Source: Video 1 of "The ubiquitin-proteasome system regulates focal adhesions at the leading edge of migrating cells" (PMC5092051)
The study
The authors scratch confluent monolayers of MCF10A human breast epithelial cells, let the cells migrate into the wound in medium without EGF, and test whether Cullin 5 (Cul5), part of a ubiquitin ligase, affects the assembly and disassembly of focal adhesions, the sites where a cell grips its substrate.

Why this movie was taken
It is the control (siCon, control siRNA) for a matching movie of cells treated with Cul5 siRNA. Cells stably express low levels of EYFP-vinculin, a focal adhesion protein; bright spots and patches are vinculin-containing adhesions, and the authors count small focal complexes as adhesions too. Single greyscale panel, TIRF microscopy with a 100× objective, so only fluorescence near the ventral (substrate-facing) surface is seen. One frame every 2 min for 120 min, starting about 6 h after wounding. No clock or scale bar; the camera pixel size was 0.16 µm, but whether the file keeps that scale is not stated.

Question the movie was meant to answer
In control migrating cells, how do vinculin-marked adhesions at the cell front and elsewhere on the ventral surface behave over time?

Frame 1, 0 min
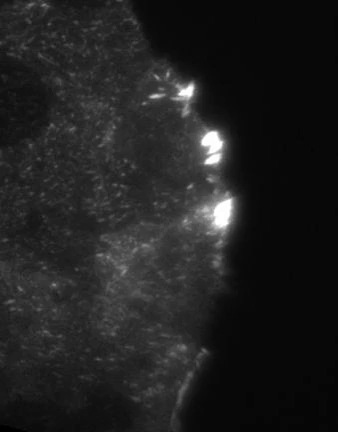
These MCF10A cells crawl from the edge of a scratched epithelial sheet into the wound, gripping the substrate through integrin adhesions. In migrating cells generally, actin polymerisation pushes the front forward and small focal complexes form beneath it. Some of these are stabilised as talin, stretched by actomyosin pulling, exposes binding sites for vinculin, which reinforces the link to actin; the rest disassemble within minutes. Advance needs both gripping and letting go. EYFP-vinculin reports where this machinery is assembled at the ventral surface, and Cul5 is being tested as a regulator of its turnover. These control cells keep Cul5, so they set the baseline.

About 6 h after wounding, the cells hold the substrate very unevenly. Vinculin is concentrated in three large clusters at protruding parts of the wound margin, probably sites of strong traction, though saturation hides whether each is one adhesion or several packed together. Short streaks behind the uppermost cluster may be older adhesions aligned with actin bundles. Elsewhere the ventral surface carries many small, dim dots and dashes, consistent with focal complexes. Farther along the margin, vinculin instead follows a thin line parallel to the edge, perhaps along a contractile actin bundle or a folded border. One frame cannot show which adhesions are growing or dissolving.

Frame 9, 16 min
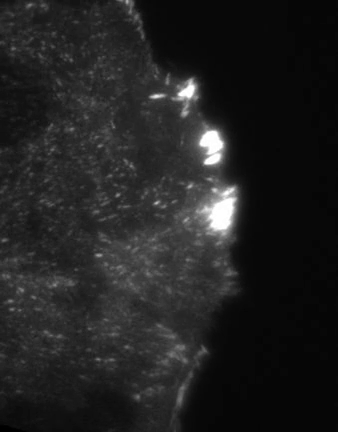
The wound margin is now pushing forward in one place and pulling back in another, and its adhesions follow suit. Beside and below the lowest large cluster, the edge advances and small vinculin spots occupy the new margin. The cluster itself enlarges and gains a patch at its outer tip, as expected if traction recruits vinculin to reinforce adhesions, although saturation hides how much was added. Above the uppermost cluster, a small protrusion withdraws and one of its short streaks disappears, while a neighbouring streak persists: adhesions close together have different lifetimes. Vinculin also builds up in short segments along the nearly stationary edge farther up, perhaps new adhesions anchoring it.

Away from the margin, a few dashes brighten within 6–10 min and last, while others fade by 14 min. So control cells renew small adhesions within minutes, whereas the middle cluster keeps its position and shape, though its molecules may still be exchanging.

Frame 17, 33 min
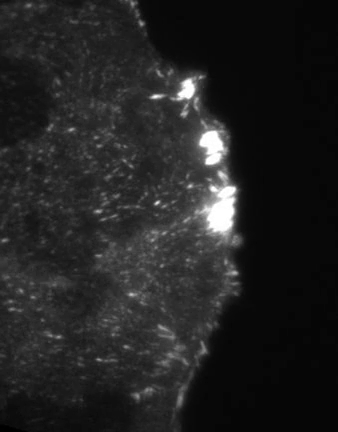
The margin around the middle cluster throws out a sheet and takes it back within about ten minutes. By 24 min a thin sheet, dim in vinculin, extends past the cluster's outer side; vinculin spots gather in it by 28-31 min. By 33 min its edge has largely drawn back, and the spots line the retreating margin. Membrane led and adhesions followed, as expected if actin polymerisation pushes first, but these small adhesions did not hold the new ground. Contraction or weakened polymerisation may have pulled it in, perhaps packing vinculin together on the way. The middle cluster itself stays put, so it is probably a stable anchor. Between it and the lowest cluster, new adhesions appear from about 26 min as the edge creeps outward, and there the gain is kept.

The outer patch on the lowest cluster brightens and becomes compact, suggesting reinforcement. Around the uppermost cluster, the short streak that had survived the earlier withdrawal fades by about 24 min and others form nearby by 31 min, while the longer inward streak lasts throughout. From 26 min, dashes line up obliquely behind the lowest cluster, perhaps along an actin bundle or a cell border. Sharper focus may exaggerate the gain in small dots elsewhere.

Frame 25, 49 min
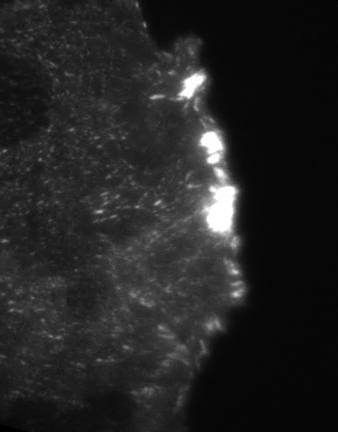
The margin beside the uppermost cluster, which had withdrawn earlier, now protrudes again. Vinculin first builds up along a thin spur at the cluster's outer tip, turning it into a thick oblique patch by 39-43 min. A small sheet appears above it from 41 min and is well extended by 47-49 min. The patch may anchor the protrusion, but this order does not prove cause. The new sheet at first holds only faint, diffuse vinculin and gains a few brighter spots by 49 min, again suggesting that membrane advances before adhesions form. Behind the cluster, one short streak fades while its neighbour persists; the longer inward streak also stays but is beginning to dim, so turnover remains selective.

Farther down the margin, the lower bulge advances steadily as its spots enlarge and brighten, and another group strengthens at the edge below by 43-49 min, consistent with nascent adhesions maturing under traction. At the lowest margin, the edge-parallel vinculin line dims while the edge there hardly moves, perhaps because a contractile border is relaxing. Small interior dots soften together across the field, which fits a change of focus better than disassembly; several longer interior dashes persist.

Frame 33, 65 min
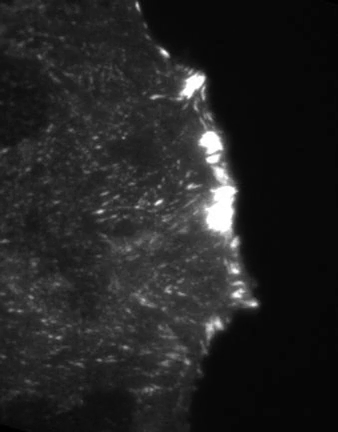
The margin abandons one protrusion and starts another. The thin sheet above the uppermost cluster shrinks by 51 min and is largely gone by 55 min, although the thick patch at its base stays put. An adhesion at the base was therefore not enough to hold it. Brighter vinculin spots stood in the sheet as it began to shrink, but they were lost or drawn back with the edge, so any adhesions it had built were probably too weak or too late. From 51 min, as it withdraws, vinculin gathers in a spot at the adjoining margin and brightens through 65 min, perhaps because contraction along the edge loads a new anchor there.

The lower bulge does the opposite. A narrow, dim spike emerges from its lower corner at about 59 min, and vinculin concentrates at its tip by 63-65 min. Again membrane leads and adhesion follows, here within minutes. At the lowest margin, where the edge-parallel vinculin line had faded, the edge begins to move outward from about 61 min.

Meanwhile the three large clusters persist, as does the longer inward streak, though it is clearly dimmer than at 33 min. The oblique band behind the lowest cluster becomes less continuous, perhaps as its actin reorganises. Fluctuating focus makes changes in the small interior dots unreliable.

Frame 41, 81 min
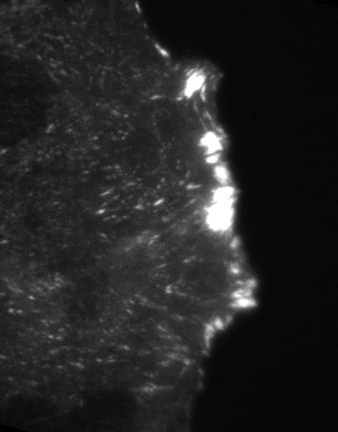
The lower bulge consolidates its new spike into a broader, better-anchored front. The spike's tip barely advances. Instead, the margin just above it moves out to join it by 71-75 min, and vinculin fills the widened corner with several short adhesions oriented roughly across the edge. The tip adhesion also thickens. This fits an early foothold being reinforced under traction; in spreading fibroblasts, adhesions along filopodia likewise grow when a neighbouring sheet advances over them and then pauses (PMC4167701). It probably helps the broader protrusion persist, unlike the sheet lost earlier beside the uppermost cluster. A brief sheet between the middle and lowest clusters, out at 67-71 min and gone by 75 min, shows that other stretches still fail.

Behind the lower front, many small vinculin dots thin out by 75-81 min, leaving a smoother zone. Focal complexes there probably disassemble as gripping shifts to the edge; nearby dashes stay sharp, so defocus alone is an unlikely explanation.

The uppermost cluster's margin protrudes again: by 79-81 min a dim sheet wraps its outer tip, once more ahead of strong adhesions. The cluster stays put, but the long inward streak dims further and partly separates from it, so even this durable adhesion is probably disassembling slowly.

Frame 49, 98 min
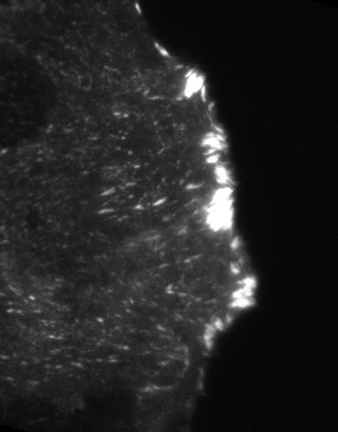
The margin again fails to keep its protrusion beside the uppermost cluster. The dim sheet around the cluster's tip is already shrinking at 83 min and is largely gone by 87-89 min, while the cluster stays put. Vinculin speckles brighten in the sheet as it shrinks, and a compact spot forms at the margin just below the cluster by 87-89 min and lasts to 98 min. The sheet was therefore not without adhesions; they may have been too weak or too late, since weakening nascent adhesions can make a cell edge shrink back (PMC2684528). Weaker actin polymerisation or stronger contraction could also have withdrawn it and gathered vinculin on the way. The lower bulge, with its dense adhesions, holds its position but barely advances.

The middle cluster reorganises and starts to lose its dense core, whose saturated area falls by more than half between 81 and 98 min. Meanwhile several short, roughly parallel adhesions strengthen across its outer side. Newer adhesions toward the wound are perhaps replacing older ones behind, probably along separate actin bundles, so this anchor is stable in place but not in structure. The thin vinculin strands linking it to the uppermost cluster fade, leaving segments along the margin.

Farther inside, several long dashes persist while some shorter neighbours fade. The long inward streak is still visible but keeps dimming, consistent with slow disassembly.

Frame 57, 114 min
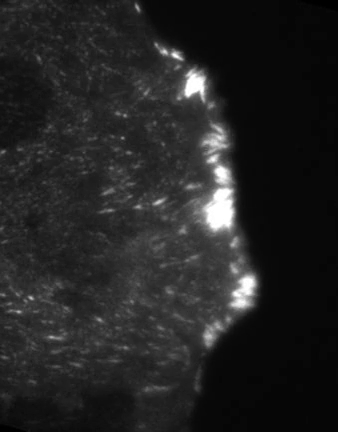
The middle cluster is now partly disassembling while the margin builds a new anchor nearby. The cluster's inner mass loses the last of its saturated core and opens into a fan of thin, separate adhesions, clearly dimmer by 112-114 min. Its outer side does not dim with it. Focus fluctuates, but the adjoining lowest cluster stays bright, so vinculin is probably leaving the older inner part, perhaps as tension on its actin bundles falls, although vinculin alone does not report tension. I called this cluster a stable anchor earlier; it is better seen as long-lived but dismantlable.

Above the uppermost cluster, a second adhesion appears beside the existing edge streak by 102 min and brightens through 114 min, probably strengthened by pulling along the margin. A faint sheet may be emerging again at this cluster's outer side by 114 min.

The long inward streak, which has dimmed gradually for more than an hour, is almost gone by 114 min: a slow disassembly rather than a sudden release. The lower bulge stays anchored with little advance, and several interior dashes persist.

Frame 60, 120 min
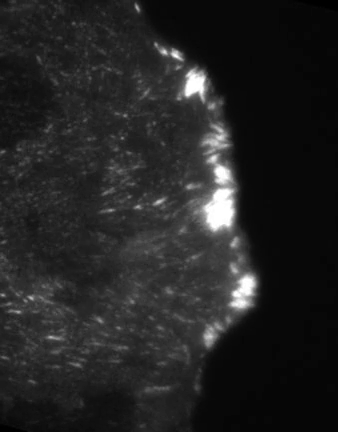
The margin below the uppermost cluster is probably trying to protrude again: the faint sheet suspected at 114 min is still there at 120 min, and a small vinculin spot becomes clearer at its outer rim from 116 min. This may be an early focal complex, but earlier sheets also carried such spots and still withdrew, so a spot alone does not secure a protrusion, and the movie ends before we learn whether this one matures.

The middle cluster's fan keeps its separate adhesions without clear further dimming, so its disassembly has slowed or paused. The paired edge streaks and the lower bulge also hold. Farther inside, a thin streak behind the lowest cluster loses much of its length by 120 min, while neighbouring dashes last. A blurrier moment at 118 min makes the smaller dots unreliable.

Over two hours, then, these control cells combine long-lived anchors at the margin with short-lived adhesions around them. Cul5's contribution can only be judged against the knockdown movie.

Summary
These MCF10A cells extend actin-driven membrane into the wound and build integrin adhesions beneath it; vinculin reinforces the links to actin. Such adhesions must both hold and release. Here the visible footprint grew by only about 7%, roughly half of it at the lower bulge. Elsewhere, thin sheets came and went. One passed the middle cluster at 24-31 min, gathered vinculin spots and had largely withdrawn by 33-35 min; two beside the uppermost cluster collapsed by 55-57 and 87-89 min. The lower bulge, by contrast, advanced steadily as its adhesions strengthened, sent out a spike at about 59 min, gathered vinculin at its tip by 63-65 min, widened by 71-75 min, and then held with dense adhesions to 120 min.

The uppermost and lowest clusters lasted throughout, both changing shape. The middle cluster's core shrank from about 80 min as parallel adhesions grew on its outer side, leaving a dimmer fan by 112-114 min. A long inward streak faded gradually from about 35 min and was almost gone by 114 min. Behind the margin, many small adhesions came and went, while some aligned dashes persisted.

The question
The movie answers this partly. At the front, control cells combine large, nearly stationary vinculin anchors with newer adhesions that follow protrusion and either strengthen or vanish (compare 0, 33 and 65 min). Long-lived anchors can still be dismantled: the middle cluster is compact at 65 min, divided at 98 min and a dimmer fan at 120 min. Elsewhere on the ventral surface, some small dots change within minutes, but roughly half of the detectable spots still have one at the same place after about 25 min, allowing for chance overlap; the brightest last about an hour, and several dashes seen at 33 or 65 min remain at 120 min. Saturation and variable focus prevent reliable assembly or disassembly rates; overall signal does not fall, so bleaching is not evident. One control field says nothing about Cul5's effect without the matching knockdown.

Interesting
1. The middle cluster opens into separate adhesions while the lowest cluster stays saturated. Its inner part dims as its outer side gains vinculin, so grip may be shifting toward the wound. Actomyosin tension or adhesion signalling may be regulated within micrometres. I am confident of the reorganisation, but unsure of its cause. Unsaturated imaging with labelled actin and traction force microscopy, plus local myosin inhibition, would test it.

2. Three thin sheets withdraw although each had gained small vinculin spots, and new spots remain at the margin where they retreat; the slower, adhesion-dense bulge persists. Small adhesions alone may not secure a protrusion, and retraction may itself concentrate or load adhesions. Weak actin polymerisation or strong contraction could also explain the failures. Confidence is moderate to low, with so few events. Kymographs of many protrusions, then local optogenetic activation of Rac or recruitment of vinculin, could separate these.

3. Several interior dashes, roughly parallel to one another behind the lowest cluster, keep nearly the same place from 33 to 120 min while others among them fade. They may anchor stable ventral actin bundles or be maturing toward fibrillar adhesions. Persistence is fairly certain, function is not. FRAP (fluorescence recovery after photobleaching), plus actin, tensin and α5-integrin imaging, would help.

